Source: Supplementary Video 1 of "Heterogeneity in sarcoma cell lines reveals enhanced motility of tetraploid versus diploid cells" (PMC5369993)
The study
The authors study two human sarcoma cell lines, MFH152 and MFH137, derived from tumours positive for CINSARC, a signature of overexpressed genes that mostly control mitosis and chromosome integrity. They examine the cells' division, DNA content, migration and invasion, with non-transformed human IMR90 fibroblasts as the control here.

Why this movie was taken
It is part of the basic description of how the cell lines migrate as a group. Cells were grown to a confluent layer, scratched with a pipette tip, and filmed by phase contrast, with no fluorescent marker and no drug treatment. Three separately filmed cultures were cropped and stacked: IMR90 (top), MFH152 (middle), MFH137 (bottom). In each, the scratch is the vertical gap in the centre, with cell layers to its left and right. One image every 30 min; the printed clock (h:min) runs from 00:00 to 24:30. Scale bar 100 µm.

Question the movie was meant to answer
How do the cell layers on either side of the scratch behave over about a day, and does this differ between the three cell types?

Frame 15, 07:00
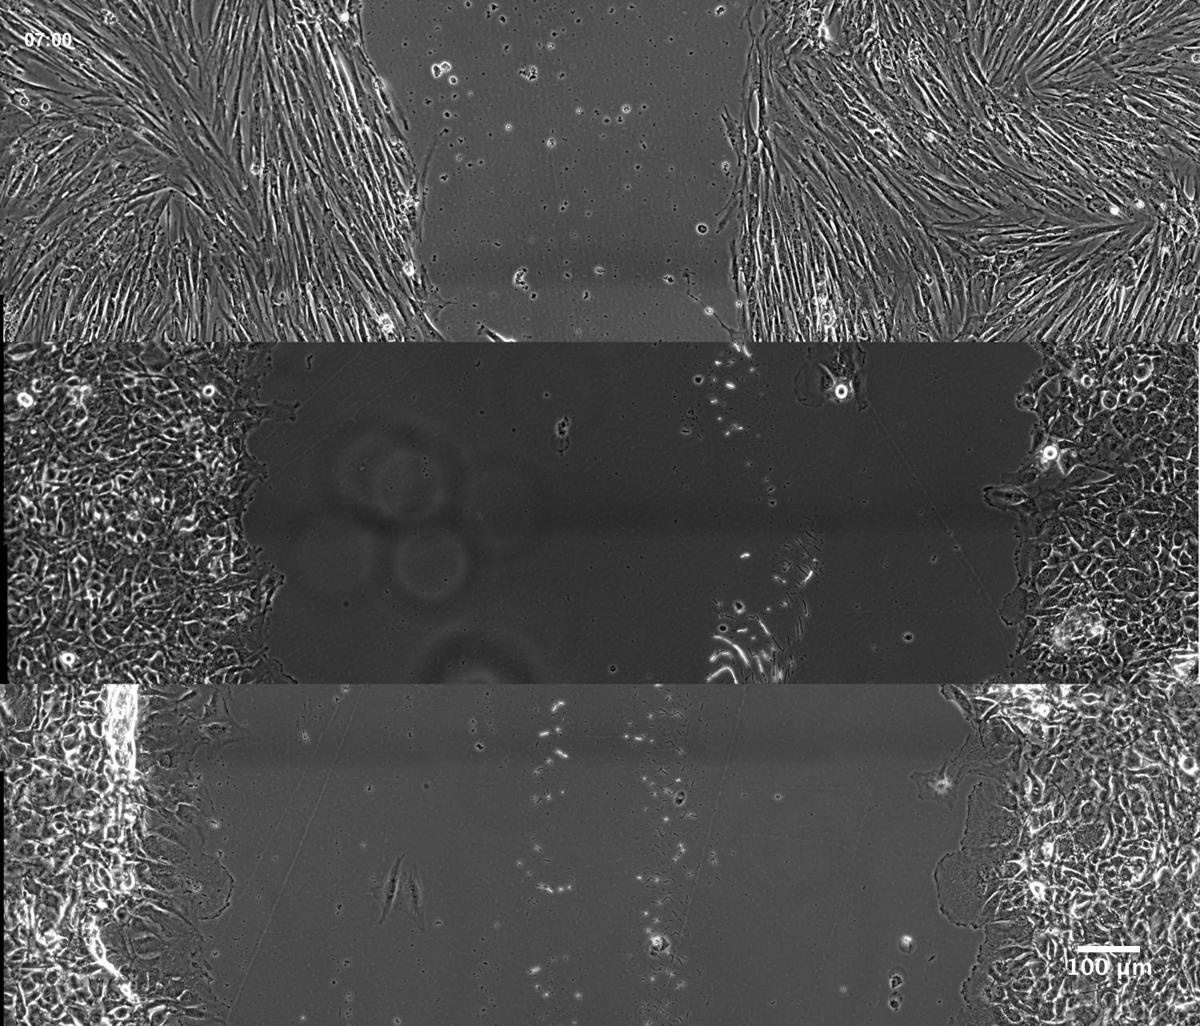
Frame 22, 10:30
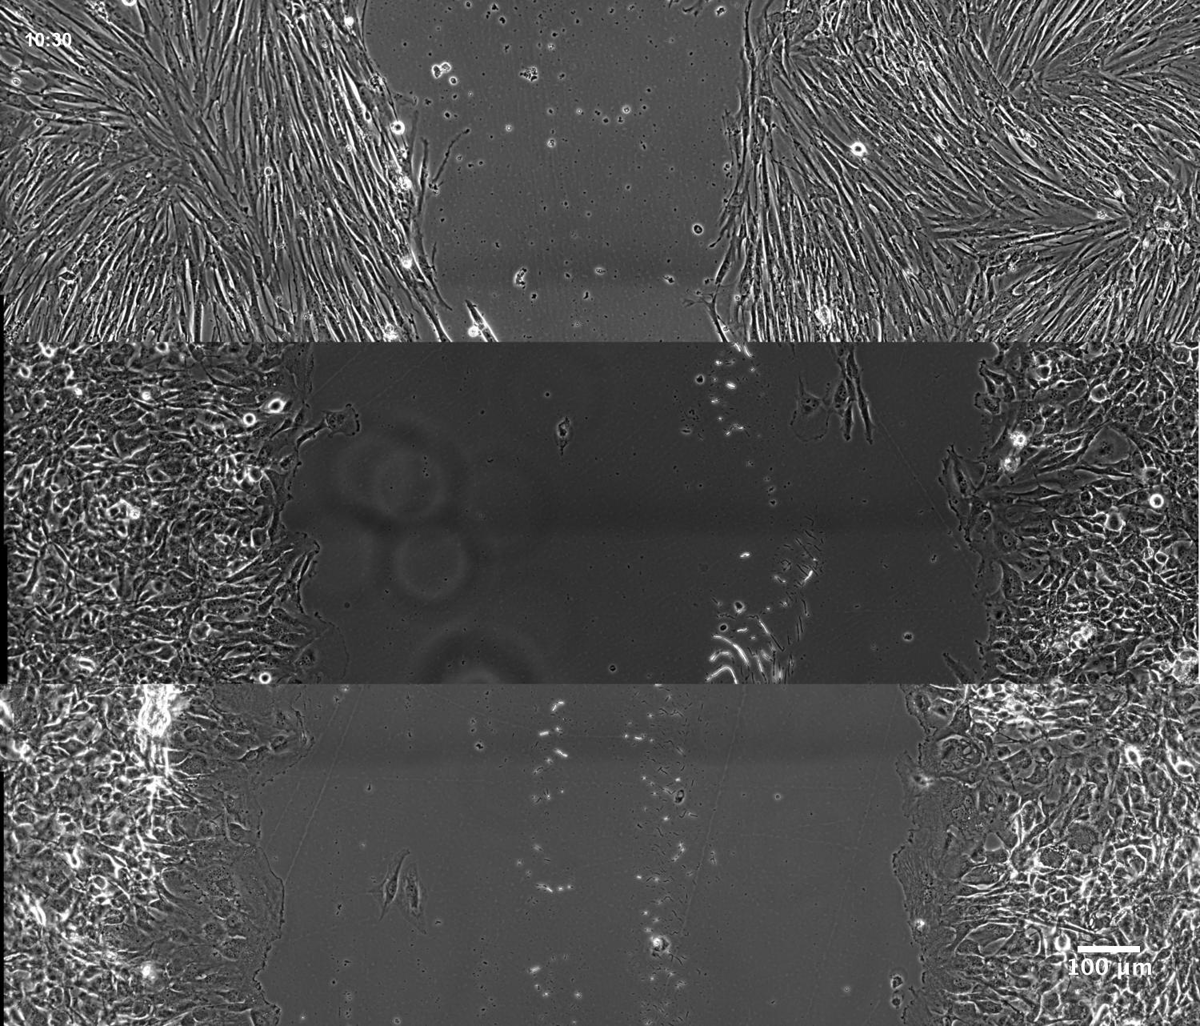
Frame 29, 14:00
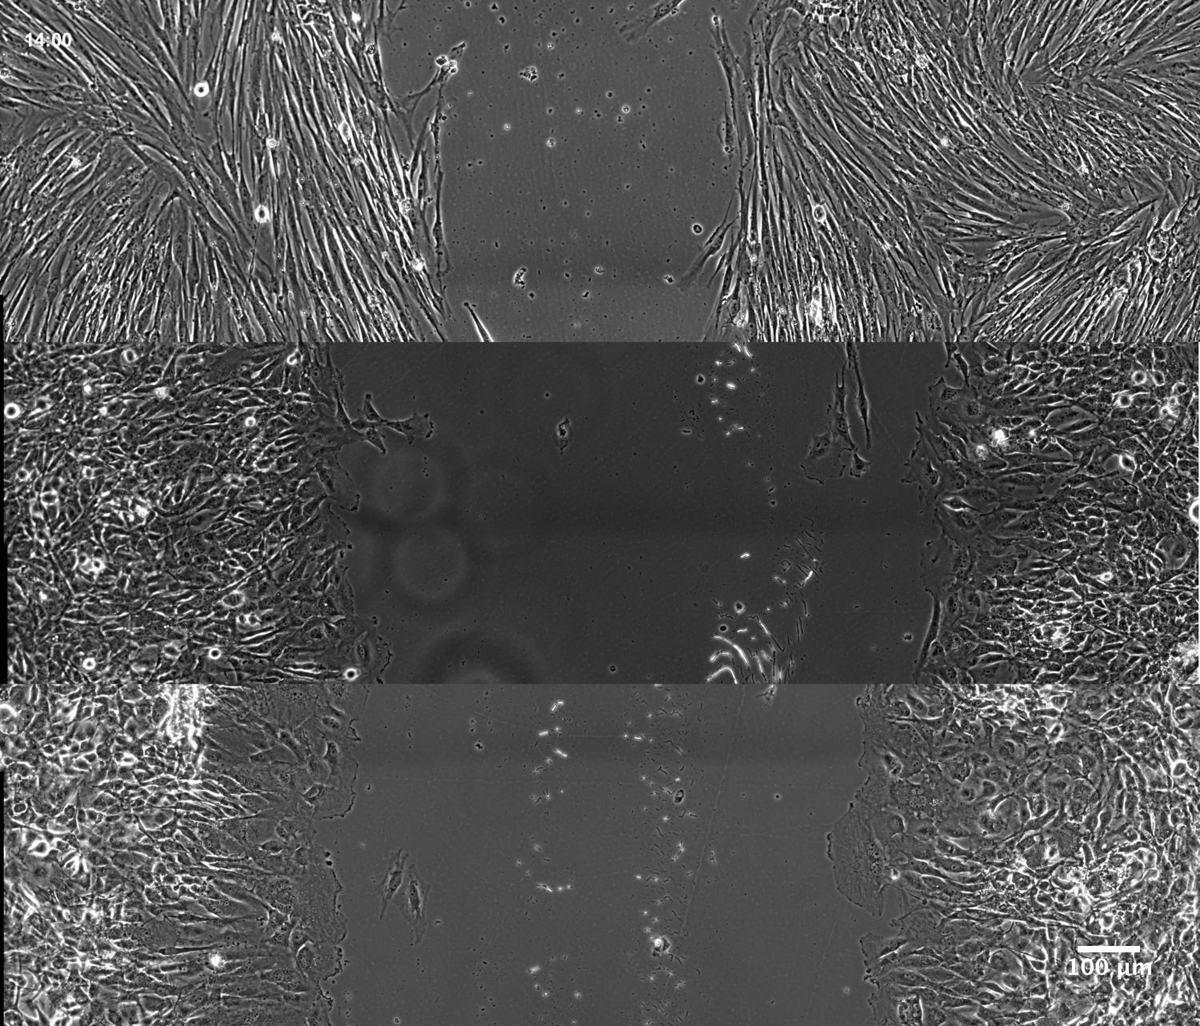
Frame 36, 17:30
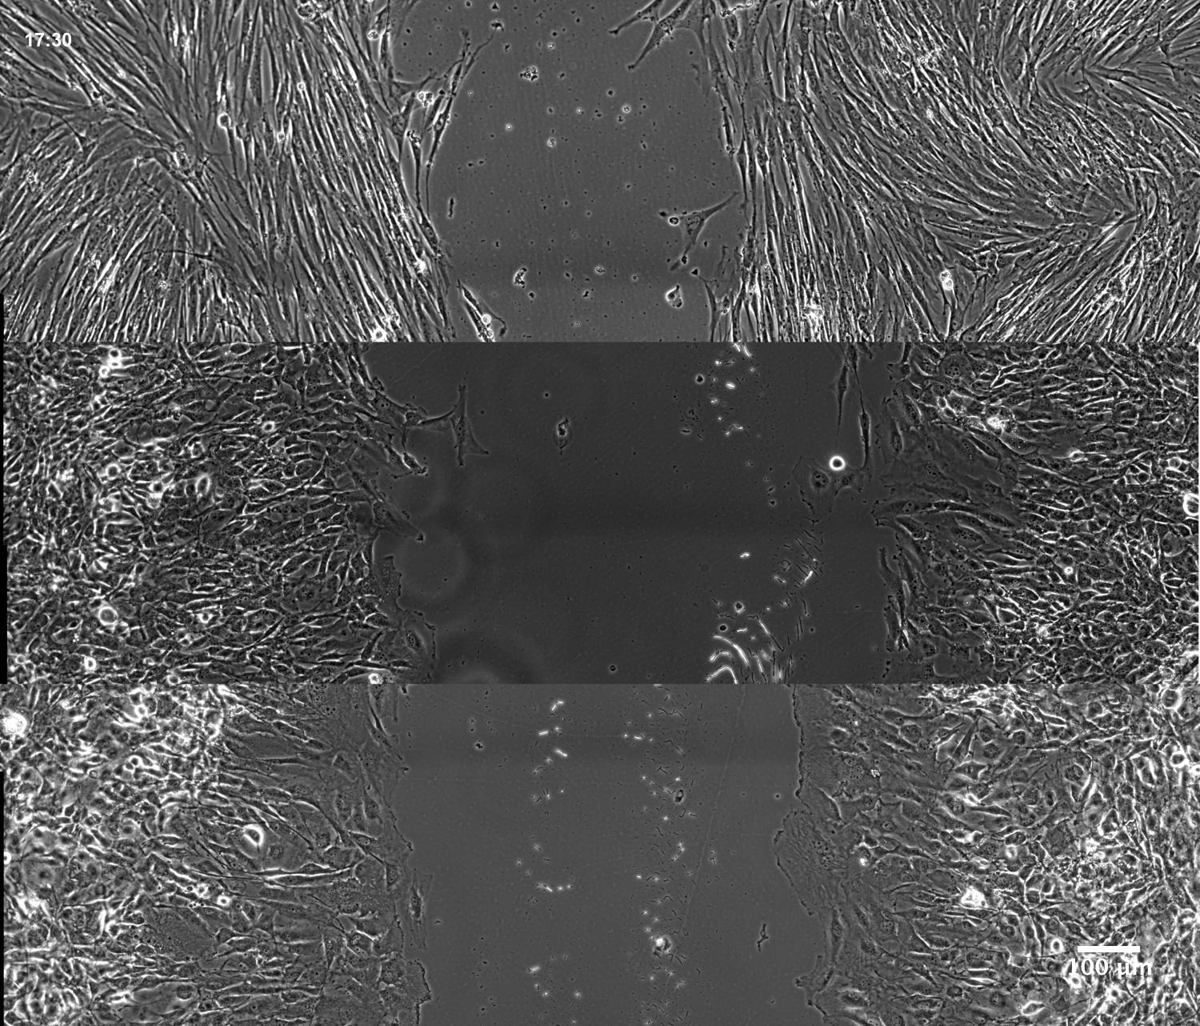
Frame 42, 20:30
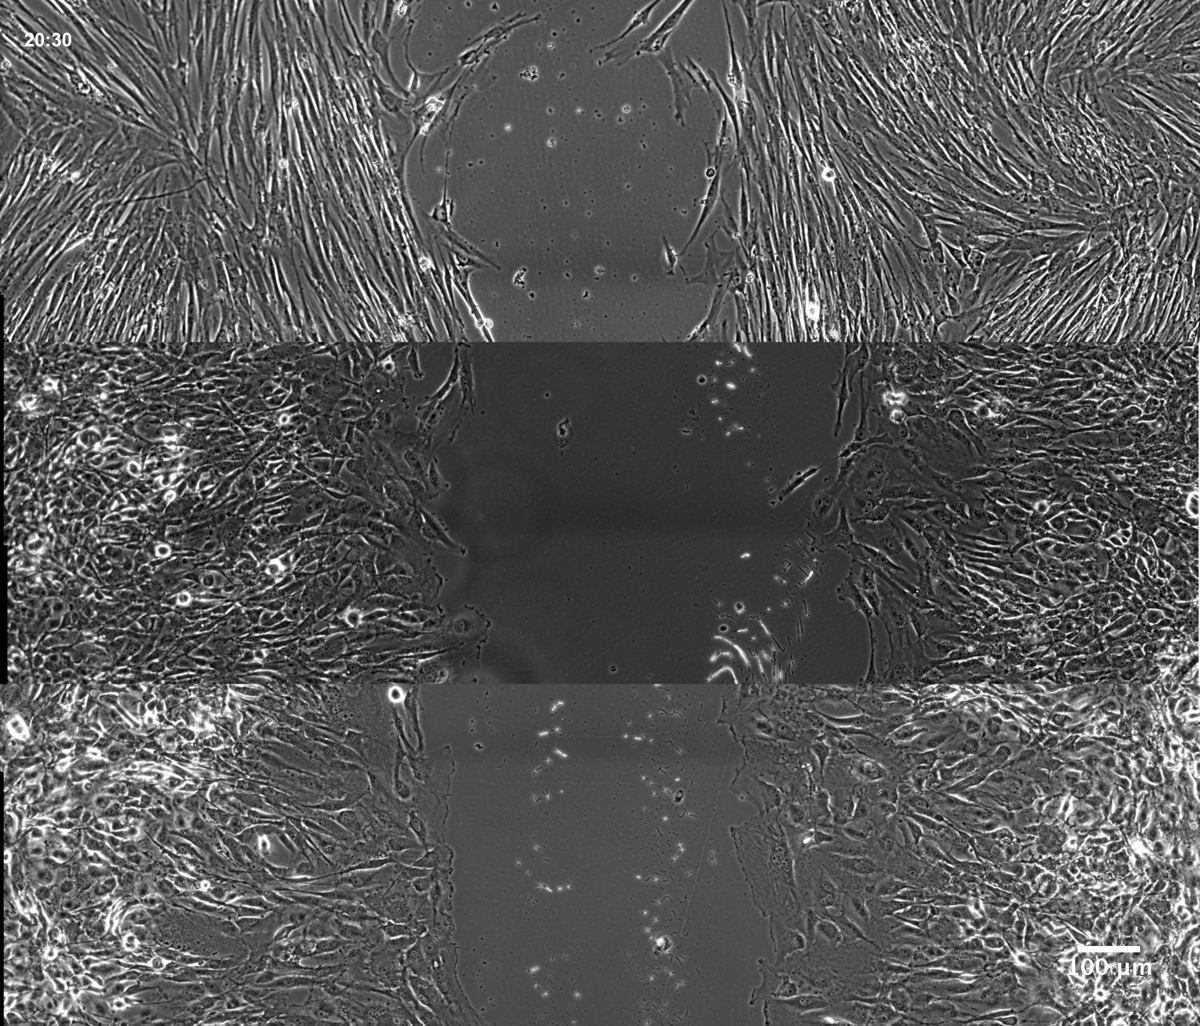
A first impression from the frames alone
Orientation toward the gap spreads backward into initially disordered sarcoma sheets. Frames: cells deep in both sheets have no preferred direction at 07:00, begin to lie lengthwise toward the gap by 10:30, and mostly do so by 14:00, while IMR90 keeps its earlier order. Knowledge: in other tumour and epithelial sheets, stretch and directed motion travel back from a free edge. Inference: mesenchymal sarcoma cells may be coupled strongly enough to transmit traction. A density gradient or independent alignment to newly freed space could give the same pattern.

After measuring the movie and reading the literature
Sarcoma cell sheets turn lengthwise toward the scratch
After a scratch, initially unaligned layers of two human sarcoma cell lines turn lengthwise toward the gap over about half a day, generally later farther from the edge, as the layer itself is stretched by its advancing front; whether the stretch causes the turning is untested.

Two tests that the proposed mechanism needs are missing: nothing here perturbs contraction or contacts, and no unscratched sheet was filmed. A third, run on the movie, came out weak. What follows is therefore a confirmed observation with an open cause.

When confluent layers of two sarcoma lines are scratched, cells behind the edge change from a disordered mosaic to lying lengthwise toward the gap. At 200-300 µm depth the order parameter is about zero at 07:00 and 0.31-0.38 near 17:00 on all four sarcoma edges (visible). Of 17 non-overlapping parcels followed through the movie, 16 aligned; of 12 IMR90 parcels, none did. These come from one culture per line. IMR90 cells began parallel to the scratch and hardly advanced, so they are a weak control, and their right sheet became more parallel still.

Backward spread is less secure. Deeper parcels tend to align later on all four edges, but in strict order on only two (MFH137 left, MFH152 right; three parcels each). In MFH152 left, parcels from 60 to 260 µm begin together at 8-10.5 h and only the 310 µm parcel is late. Half-panel repeats are noisy. I give no wave speed.

What accompanies it? The front moves faster than the rear, so the tissue is drawn out toward the gap. Parcels that stretch more align more (rank correlation about 0.75), and stretch crosses threshold first in 12 of 15 parcels. Digitally stretching the early images 1.5-fold produces a rise of 0.20-0.25, about the right size. Against this, with depth held constant strain predicts alignment only weakly (0.25-0.33), and some parcels align before or beyond their strain, while one strained parcel lagged for hours. Passive stretch is probably a contributor but not a sufficient account.

Cells crawling separately into released space would produce the same gradient of speed and orientation, and isolated cells of these lines elongate alone. Traction passed through contacts, the first reader's inference, remains compatible and untested.

The paper uses the scratch only for closure speed (Fig 1A) and, where read, says nothing of orientation. The nearest paper opened, PMC4109844, already describes backward waves of stretching and elongation in stimulated carcinoma sheets. What remains new is the case, two unstimulated sarcoma lines, and a strain comparison that does not settle the cause. Strain-matched myosin or N-cadherin perturbation would.

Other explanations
1. Released space or density gradient: cells crawl outward independently and elongate as room opens. FOR: depth predicts alignment beyond strain; isolated cells of both lines elongate without neighbours; several parcels align more or earlier than their strain. AGAINST: nothing decisive in this movie; cell density was not measured. Probability 0.4 as main driver.

2. Recovery after scratching at all depths at once. FOR: MFH152 L from 60 to 260 µm starts at 8-10.5 h with no order. AGAINST: MFH137 L and MFH152 R are ordered by depth, and the deepest MFH137 R parcel never crosses 0.1. No unscratched sheet exists. Probability 0.1 overall; it cannot be excluded for MFH152 L.

3. Advection of already aligned front cells. AGAINST: followed parcels change orientation themselves. Probability 0.05.

4. Image artefact. FOR: the bright rolled scratch edge makes early MFH137 S negative near the edge, and its disappearance inflates part of the rise there. AGAINST: drift 1-2 px, isotropic noise near 0, visible by eye, absent in IMR90. Probability 0.03 for the whole effect.

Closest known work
NEAREST, opened (passages): PMC4109844, Zaritsky 2014. SAME: backward-propagating wave of acceleration and stretching from a wound edge in DA3 tumour sheets; cells enlarge and elongate toward the wound, and directional migration follows by about 1 h. DIFFERS: HGF/SF-stimulated carcinoma and MDCK; eccentricity and directionality rather than nematic order. LEFT AS NEW HERE: two unstimulated sarcoma lines, and orientation measured against accumulated strain in followed parcels.

PMC3435317, Zaritsky 2012, opened (passages). SAME: distant cells gradually speed up, spread and elongate during closure. DIFFERS: HGF/SF-treated adenocarcinoma.

PMC4902125, review, opened (passages). SAME: says stress through adherens junctions progressively aligns cells toward free space, and that mesenchymal cells can migrate collectively. DIFFERS: no sarcoma sheet data in the passages read.

Abstracts only, not opened: PMC5990758 (backward velocity waves), PMC7591531 (MDCK front cells elongate), PMC11459176 (modelled flow-aligned nematic order), PMC8478414 (radial alignment of confined rat fibroblasts).

9 title/abstract searches of open papers found no report in sarcoma sheets; closed-access papers were not covered.

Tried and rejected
Wave speed: dropped, because onset is strictly depth-ordered on only 2 of 4 edges and half-panels disagree. Strain as sole driver: dropped, because the partial correlation given depth is only 0.25-0.33. Earlier pooled correlations (0.76, 0.84) used 32 overlapping parcels and are replaced by 17 non-overlapping ones. Fixed-position onsets: the field holds only about 200-400 µm of sheet and gave few values. First front detector: stuck on gap debris, replaced. Phase-texture widths: measure bright borders, not cell size, so no density test. PIV frames with panel jumps were dropped; mean and median PIV agree.

